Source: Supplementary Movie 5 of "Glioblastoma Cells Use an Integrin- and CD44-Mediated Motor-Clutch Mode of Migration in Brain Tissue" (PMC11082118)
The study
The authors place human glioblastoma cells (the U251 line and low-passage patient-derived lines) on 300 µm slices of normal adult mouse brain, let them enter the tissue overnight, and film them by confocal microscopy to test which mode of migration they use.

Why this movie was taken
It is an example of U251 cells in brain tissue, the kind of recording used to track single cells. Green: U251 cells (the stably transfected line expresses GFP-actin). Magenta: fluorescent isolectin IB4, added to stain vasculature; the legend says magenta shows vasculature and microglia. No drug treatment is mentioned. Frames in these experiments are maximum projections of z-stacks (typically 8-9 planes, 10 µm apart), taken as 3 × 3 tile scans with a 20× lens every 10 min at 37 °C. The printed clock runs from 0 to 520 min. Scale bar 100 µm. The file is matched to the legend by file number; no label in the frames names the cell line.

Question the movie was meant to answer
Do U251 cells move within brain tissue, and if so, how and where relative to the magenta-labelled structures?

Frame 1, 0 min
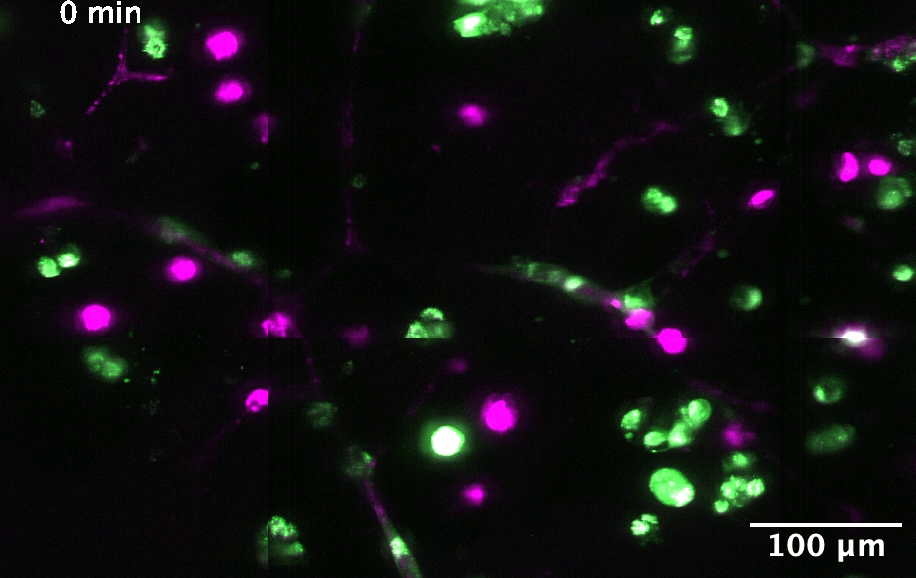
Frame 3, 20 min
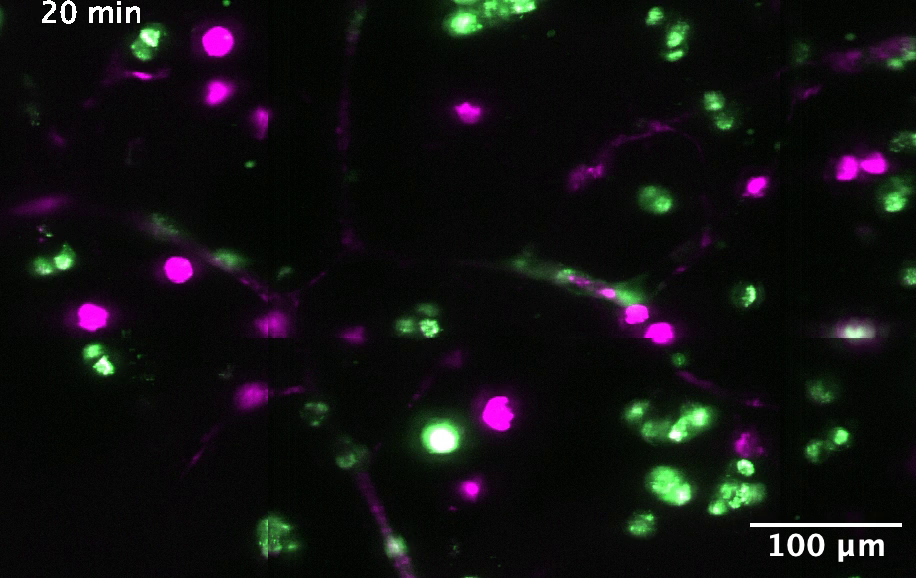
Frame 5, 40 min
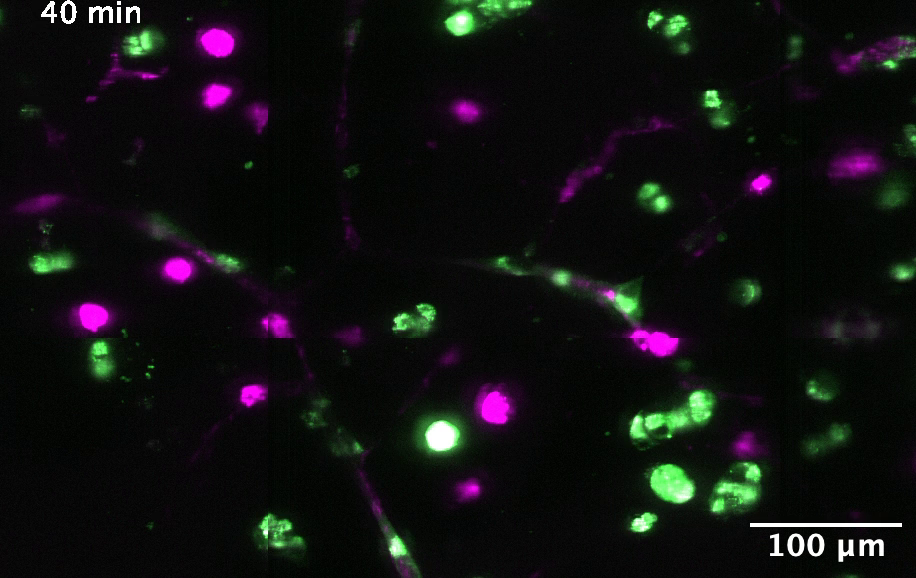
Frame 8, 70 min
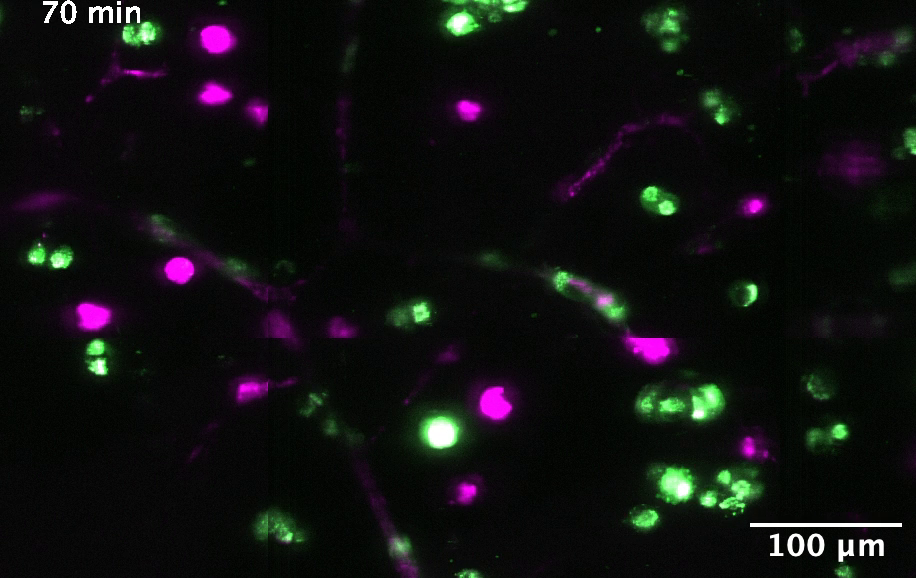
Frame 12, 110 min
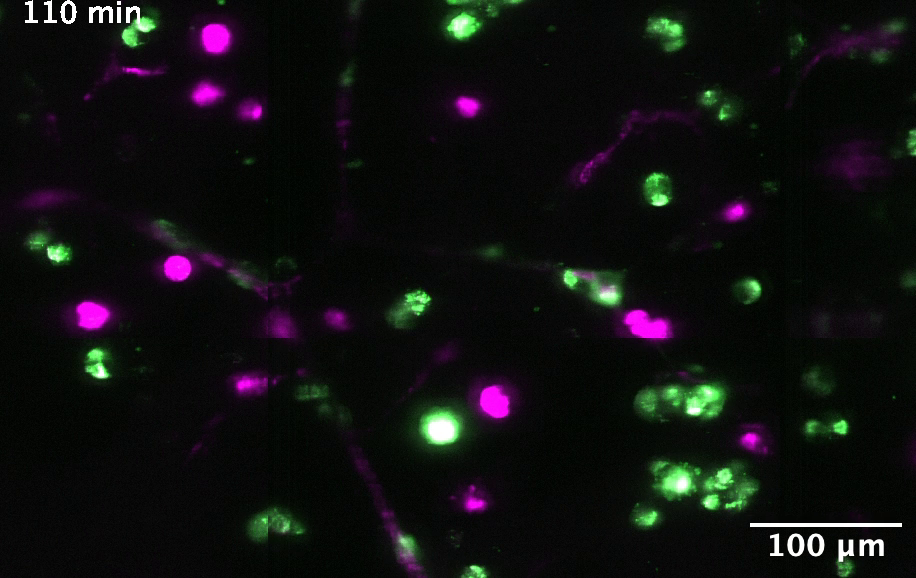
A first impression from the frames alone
A rounded off-vessel cell or pair seems to reach the vessel and lengthen along it. At 0-150 min a lobed actin-rich body lies clearly beside the oblique vessel. By about 310-340 min it overlaps the vessel, roughly 20 µm from its start after allowing for shared drift, and from about 400 min it is drawn out along the strand. My notes treated rounded and vessel-associated cells as separate populations. If this is one cell throughout, it shows a rounded cell joining the vessel and taking up the elongated state. Overlap in projection, or the vessel moving toward the cell, could give the same picture.

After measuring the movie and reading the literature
Rounded tumour body nears vessel without lasting elongation
One rounded, two-lobed body of glioblastoma cells moves about 25 µm until it lies beside a brain vessel in the projected image, lengthens slightly for about half an hour, and then is two round lobes again, so it does not become an elongated vessel cell during the film.

What cannot be tested comes first. The file is a projection of planes about 10 µm apart, so touching the vessel and lying above or below it look the same. No marker shows whether the body is alive. The account rests on one body, and no rate of vessel joining could be obtained: the attempt over 13 long tracks failed its own check.

The first reader saw a lobed body reach the oblique vessel and then draw out along it. The approach is real. One object can be followed through all 53 frames. Its distance to the vessel falls from 39 to 14 µm by 300-340 min, then settles at 15-17 µm. The body moves about 30 µm and the vessel about 4 µm, while three neighbours move 2-6 µm. So neither general drift nor a moving vessel explains it. Local tissue flow could: puncta ahead of the body shift about 23 µm the same way, and some lectin-positive bodies elsewhere move 20-29 µm.

A lasting elongation is not there. Mean lobe aspect ratio is 1.24 before and 1.29 after arrival, and lobe separation is 13.4 and 13.2 µm. The measure would have seen a change: artificially stretching the same body 1.25, 1.5 or 2 times raises the lobe ratio to 1.49, 1.75 or 2.32, and a spindle-shaped vessel cell in the same field gives 2.21. One result goes the other way. At 390-410 min the lobe ratio reaches 1.47-1.55, equal to a 1.25-fold stretch, just when the first reader noted lengthening; by 430 min it is back to 1.29, and the body ends as two round lobes. I read this as a brief, weak change on top of the two lobes turning parallel to the strand; brief spreading on contact remains possible at about 0.2.

My first control, a vessel cell that seemed to round up and flatten, was withdrawn: most of its lengthening is two bodies moving apart.

None of five other movies showed the event on sampled frames, but most are crops around cells already on vessels, so this says little.

All six source figures were viewed. Fig. 3A includes U251 tracks of this length, without vessel position or shape; Fig. 1 shows cells already on vessels. The event is not described. Movement towards vessels is established for glioblastoma (PMC7012982). What remains is one ordinary example of approach, with the proposed switch from rounded to elongated unsupported.

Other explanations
1. A rounded cell joins the vessel and takes up a lasting elongated state: about 0.05. Lobe ratio at the end 1.16-1.26 (frames 50-53) against 2.21 in a spindle vessel cell. A later change after 520 min is outside the film.
2. Brief spreading on contact that reverses: about 0.2; supported by frames 40-42, but contact is unshown and the edge gap then is about 4-5 µm.
3. Passive local tissue movement: about 0.3, compatible with the best explanation. For: puncta ahead of the body move the same way, median y 235 to about 200, i.e. about 23 µm; some lectin-positive bodies elsewhere move 20-29 µm. Against: three neighbours moved 2-6 µm.
4. Different depth, no contact: about 0.4. The vessel end has a lower normalised edge gradient than the body in 7 of 7 sampled frames (0.096-0.145 vs 0.148-0.198), and than an in-focus strand segment (0.161-0.219), but the difference is only 0.145 vs 0.148 at frame 49, and a wide vessel would also look soft.
5. Vessel moves to cell: under 0.05 (about 4 µm, same direction as the body).
6. Cell swap: under 0.05 (mean step 2.5 µm).
7. Dying body carried passively: about 0.25; no viability marker.

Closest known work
PMC7012982 (opened) is nearest: review defining vessel co-option as movement towards and then along vessels, seen in slices and intravitally. Same: approach. Differs: here no movement along the vessel is shown. 
PMC6818150 (opened): U251 in mouse brain slices, vessel pulling and perivascular vs off-vessel motility; no shape change on joining in the passages read. 
PMC4102477 (opened): GFP-actin GBM cells contact and bend vessels in slices through beaded protrusions; a loose resemblance to the puncta only. 
PMC11058782 (opened): vessel-co-opting cell state, marker-based. 
PMC5602046 (opened): a search for shape words found nothing; not otherwise read. 
Left as new: nothing beyond one further example of approach.

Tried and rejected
My first positive control failed. The neighbouring vessel cell (aspect ratio 1.1 to 3.2) lengthens mainly because two bodies separate, 7.4 to 19.5 µm, and its lobe ratio is already 1.68 when it is a round ring, because the fit halves a ring; it may be a division, with no nuclear label to show it. Replaced by artificial stretch and a true spindle cell. 
Counting approaches to vessels over the 13 long green tracks was attempted and not used: the strand mask missed the vessel under a cell that sits on it at the start (101 µm), and one track of 113 µm looks like a linking error. So no rate of recruitment can be given. 
Shared drift as the whole cause and cell swap were rejected. An earlier statement that the puncta stay 13-16 µm ahead was too tight: the range is 4.6-23.3 µm.

